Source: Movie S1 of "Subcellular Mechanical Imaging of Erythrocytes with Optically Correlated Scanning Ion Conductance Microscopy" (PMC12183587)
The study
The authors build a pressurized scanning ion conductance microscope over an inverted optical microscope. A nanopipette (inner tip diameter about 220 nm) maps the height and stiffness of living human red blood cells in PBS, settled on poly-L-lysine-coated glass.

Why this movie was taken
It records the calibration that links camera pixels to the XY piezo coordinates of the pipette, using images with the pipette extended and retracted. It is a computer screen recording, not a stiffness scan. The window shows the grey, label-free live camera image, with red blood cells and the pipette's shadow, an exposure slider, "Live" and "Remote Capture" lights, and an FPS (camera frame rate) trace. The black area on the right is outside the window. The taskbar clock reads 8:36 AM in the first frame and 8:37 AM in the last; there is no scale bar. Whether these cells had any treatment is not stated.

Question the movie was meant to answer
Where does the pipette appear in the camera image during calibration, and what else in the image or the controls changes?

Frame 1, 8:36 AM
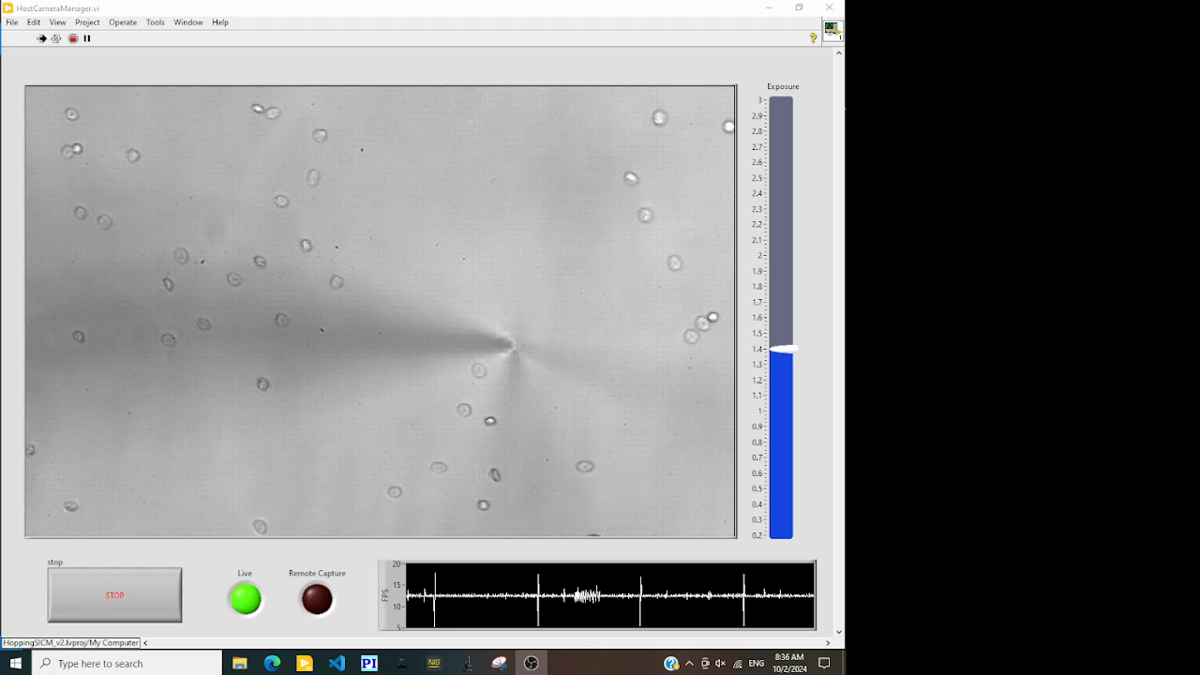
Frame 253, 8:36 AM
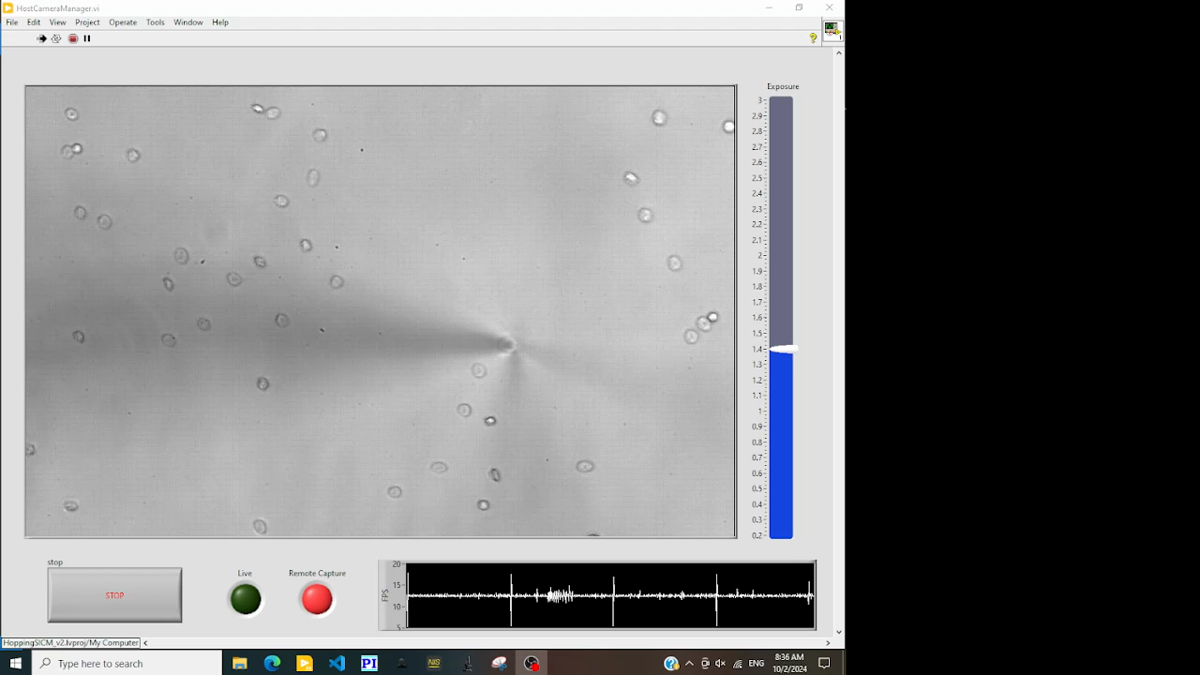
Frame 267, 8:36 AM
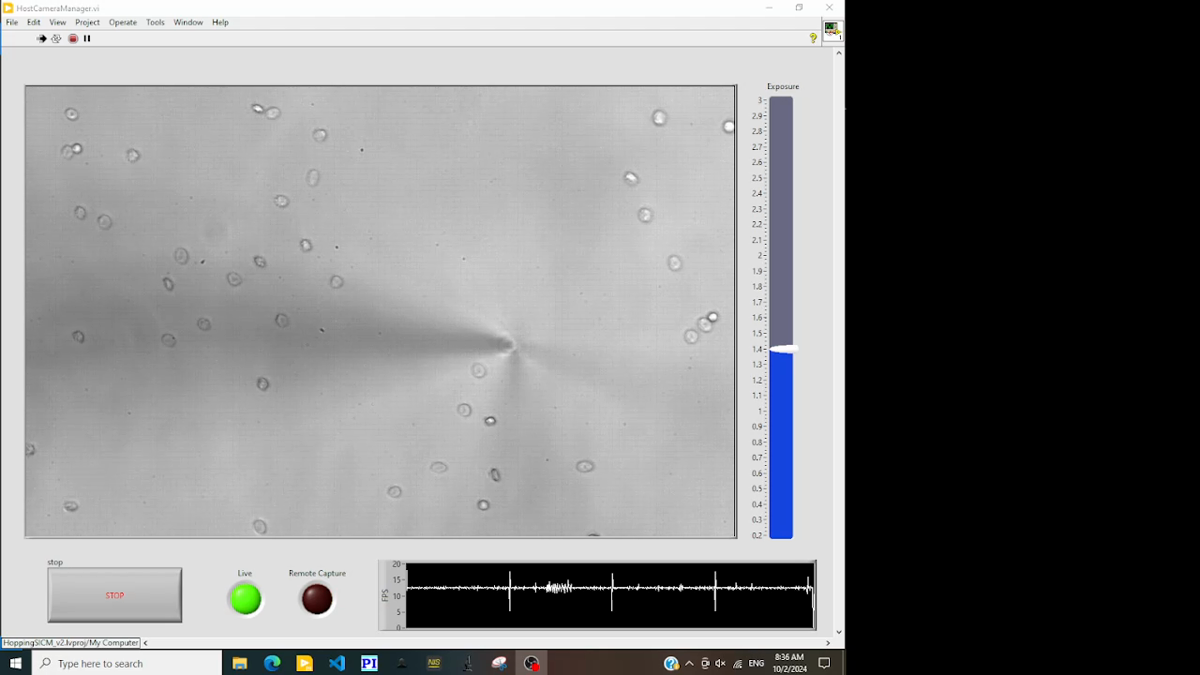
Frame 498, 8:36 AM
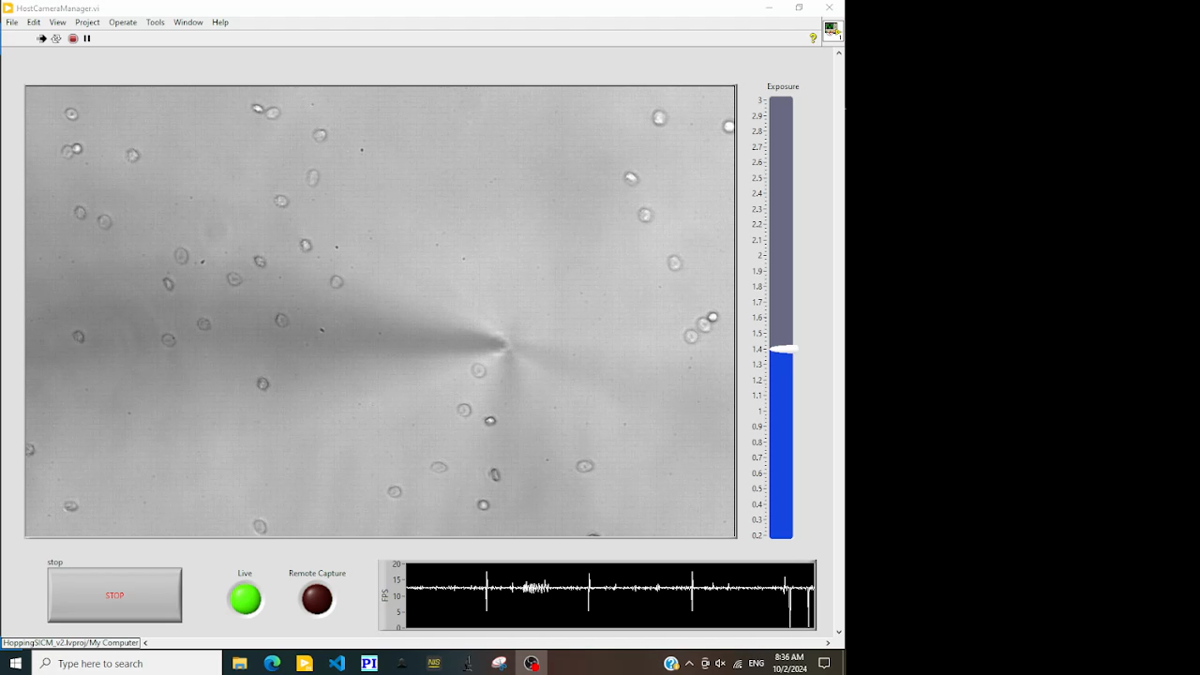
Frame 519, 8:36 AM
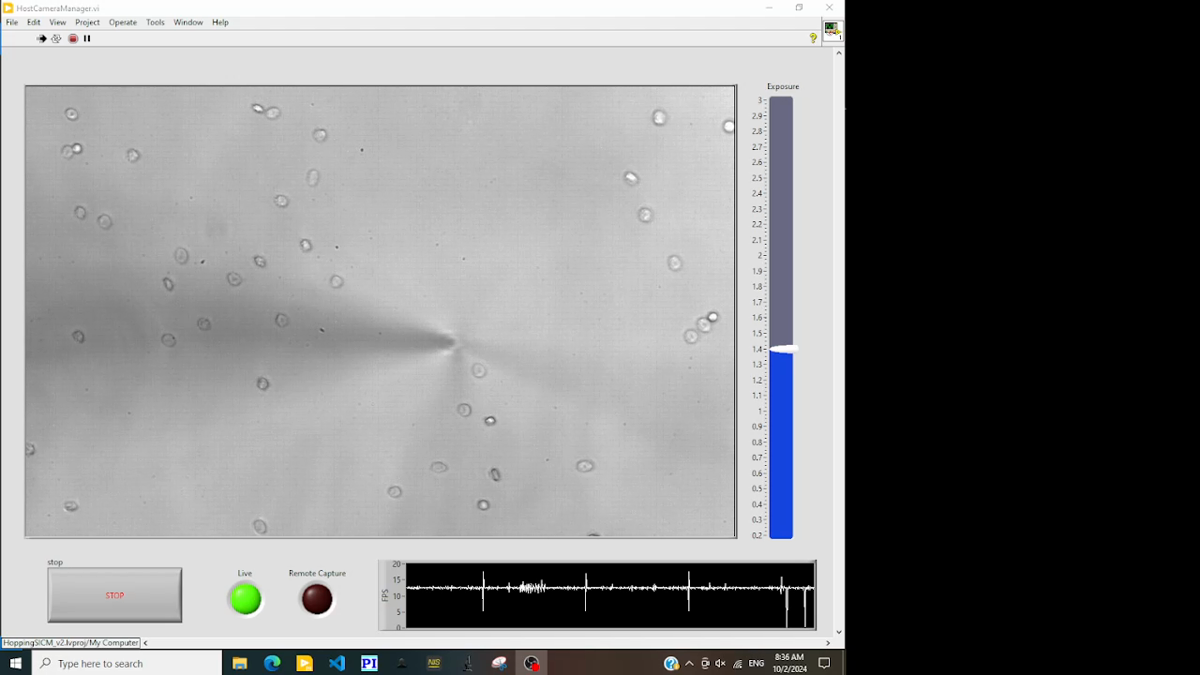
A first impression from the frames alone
One red cell pivots about 50° around a bright neighbour on a fixed radius while the other cells stay still. Seen: the middle cell starts in line between a pale cell and a small bright cell. It swings gradually around the bright cell until it lies almost straight across from its starting bearing, then nearly stops. Centre spacing to the bright cell hardly changes, and the bright and pale cells hold. The motion is under way before the pipette first moves, goes on through calibration and scanning, and is not stepped with captures, travels or hops. Known: mature red cells do not crawl. Inference: the cell is poorly bound to the poly-L-lysine but tethered to its neighbour, and weak flow, convection or settling turns it like a pendulum toward a stable bearing. This is the only clear cell movement in the recording, and it shows that attachment is not uniform, which matters for any stiffness map.

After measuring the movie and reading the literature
One loosely held red cell swings around neighbour
In a field of otherwise nearly still red blood cells, one cell (of 36 tracked) jiggles and drifts about 50 degrees around a neighbour it stays beside, as if not stuck to the glass, and a faint unlabelled mark that fits this motion appears in the paper's own calibration figure.

What drives this motion could not be tested: there is one movie, no tracer, and no run without the pipette. What can be shown is the motion itself.

Of 36 tracked red cells on a coated slide, one behaves differently. The middle cell of a three-cell cluster swings about 50° around its bright neighbour, an arc of some 7 µm, with spacing constant within 6%. The other 35 share a slow drift. After frame 1703, with that drift removed, none of the 35 moves more than 0.3 px while the middle cell moves 5.35 px. The second bright/pale pair that I tracked ends at its starting bearing. The observation is confirmed.

The motion is a biased jiggle. Five of 20 short blocks run backwards, yet 10 of 10 longer blocks run forwards. In the second half its angular variance grows with lag, unlike the control pair's. If the movie runs at 30 frames per second, as a modest hop-like peak suggests, the jiggle is about that of a red cell free of the glass. The extra drift would need only about 16 fN (inference). Slow convection, residual flow or tilt is my preferred bias.

Several measurements limit the first reading. Rotation does not decay in 600-frame blocks, so a pendulum settling to rest is not supported. The largest of four post-travel steps follows the longest tip travel; the link is not significant (p=0.13) but four events cannot exclude it. Some rotation precedes any tip move, though by less than two diffusive standard deviations. The cell spins only about half as much as its bearing changes, and later changes outline, so the contact is not a clean rigid pivot. Another cell, at (585,466), shifts slightly too.

The paper calls its cells immobilized and warns that calibration is sensitive to sample movement, but reports no moving cell. Figure 2a's differential image nevertheless carries an unlabelled spot at the cluster. Subtracting the movie's capture frames reproduces it in 3 of 3 calibration points, at 35-49% of the tip signal, below the authors' 95% threshold.

The nearest work I opened covers red cells tethered to glass under strong shear and sliding doublets. What remains is a single, ordinary-looking case with a practical point: at least one cell in this field was not firmly attached, and the calibration difference image could reveal such a cell before its stiffness is mapped.

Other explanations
1. Stage drift, display or focus artefact: 35 of 35 other cells stay still after common drift is removed. Probability 0.01.
2. Pipette-driven (2 kPa jet, or fluid dragged by moves and hops). For: M moves mostly away from the pipette side; the largest of 4 post-travel steps follows the longest travel (8.8°); mean after travels 3.4° against 2.0° (p=0.13, n=4, a check: underpowered, not excluded). Against: 3 of 4 travels show no clear step, a similar fast spell has no long travel, some rotation precedes any move, the tip is about 127 µm away and an estimated jet of nm/s there is too slow (inference). The pipette was in the bath throughout, so a steady effect cannot be excluded. Main cause 0.12; some contribution 0.3.
3. Contact-driven sliding along B or peeling and settling, without outside flow. For: outline and one tracker's spacing change after about frame 2100. Against: about half of the rotation (25°) came before the pop-up. Probability 0.22, may coexist.
4. Pure unbiased diffusion. For: reversals in 5 of 20 blocks. Against: 10 of 10 longer blocks positive, P about 0.0003 under simple diffusion. Probability 0.04.
5. Active crawling or a non-red cell: disc-like look, no protrusion seen. Probability 0.01.
6. B and M turn together as a pair: B's core orientation shows no trend (-10.5° to -13.0°, range -8° to -19°), but the bright core may be a lens image. Not excluded.

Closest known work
Nearest opened: PMC8228733 (selected passages), a review citing Hochmuth's red cells adhered to glass that grow tethers under shear above about 0.15 Pa. Same: a red cell held locally and moved by fluid. Differs: anchor is the glass, flow is strong and imposed, membrane is drawn out; here the anchor is a neighbour cell and no flow is applied.
PMC9763627 (opened, selected passages): model of red-cell doublets sliding at 0.18-0.36 µm/s with bridging proteins; point-contact pairs in fibrinogen and albumin did not slide. Same: two touching red cells in relative motion. Differs: free doublets with bridges; here washed cells in PBS, one fixed, about 0.07 µm/s.
PMC12183587 (source, opened): general warning about movement and the unlabelled residual.
Abstract only: PMC5349612 (rotation tracking of rolling cells), PMC7026440 (red cells sedimenting near a wall).
Left as new: only the particular case, one washed red cell pivoting about a fixed neighbour on poly-L-lysine, and its false spot in a tip-finding difference image. Nine title/abstract searches found no such description, which is weak evidence of absence.

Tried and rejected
Watershed merged M with B around frames 1000-1250; replaced there by a fixed-annulus centroid. M's own spin by polar matching came out at about half the bearing change up to frame 2100 (about 18° against 37°), which speaks against a clean rigid pivot; unreliable later. Exponential approach to a stable bearing: no better than a line, and block rotations do not decay. Link of rotation to tip travel: p=0.13 with 4 events, inconclusive. Frame-to-frame difference around cells gave poor contrast (M about 2.0-2.3 against 1.5-1.8 for most others near it), so lagged displacement was used. Temporal-variability map: M the brightest fluctuating object away from the tip, no obvious tracer. First crops missed the cluster.

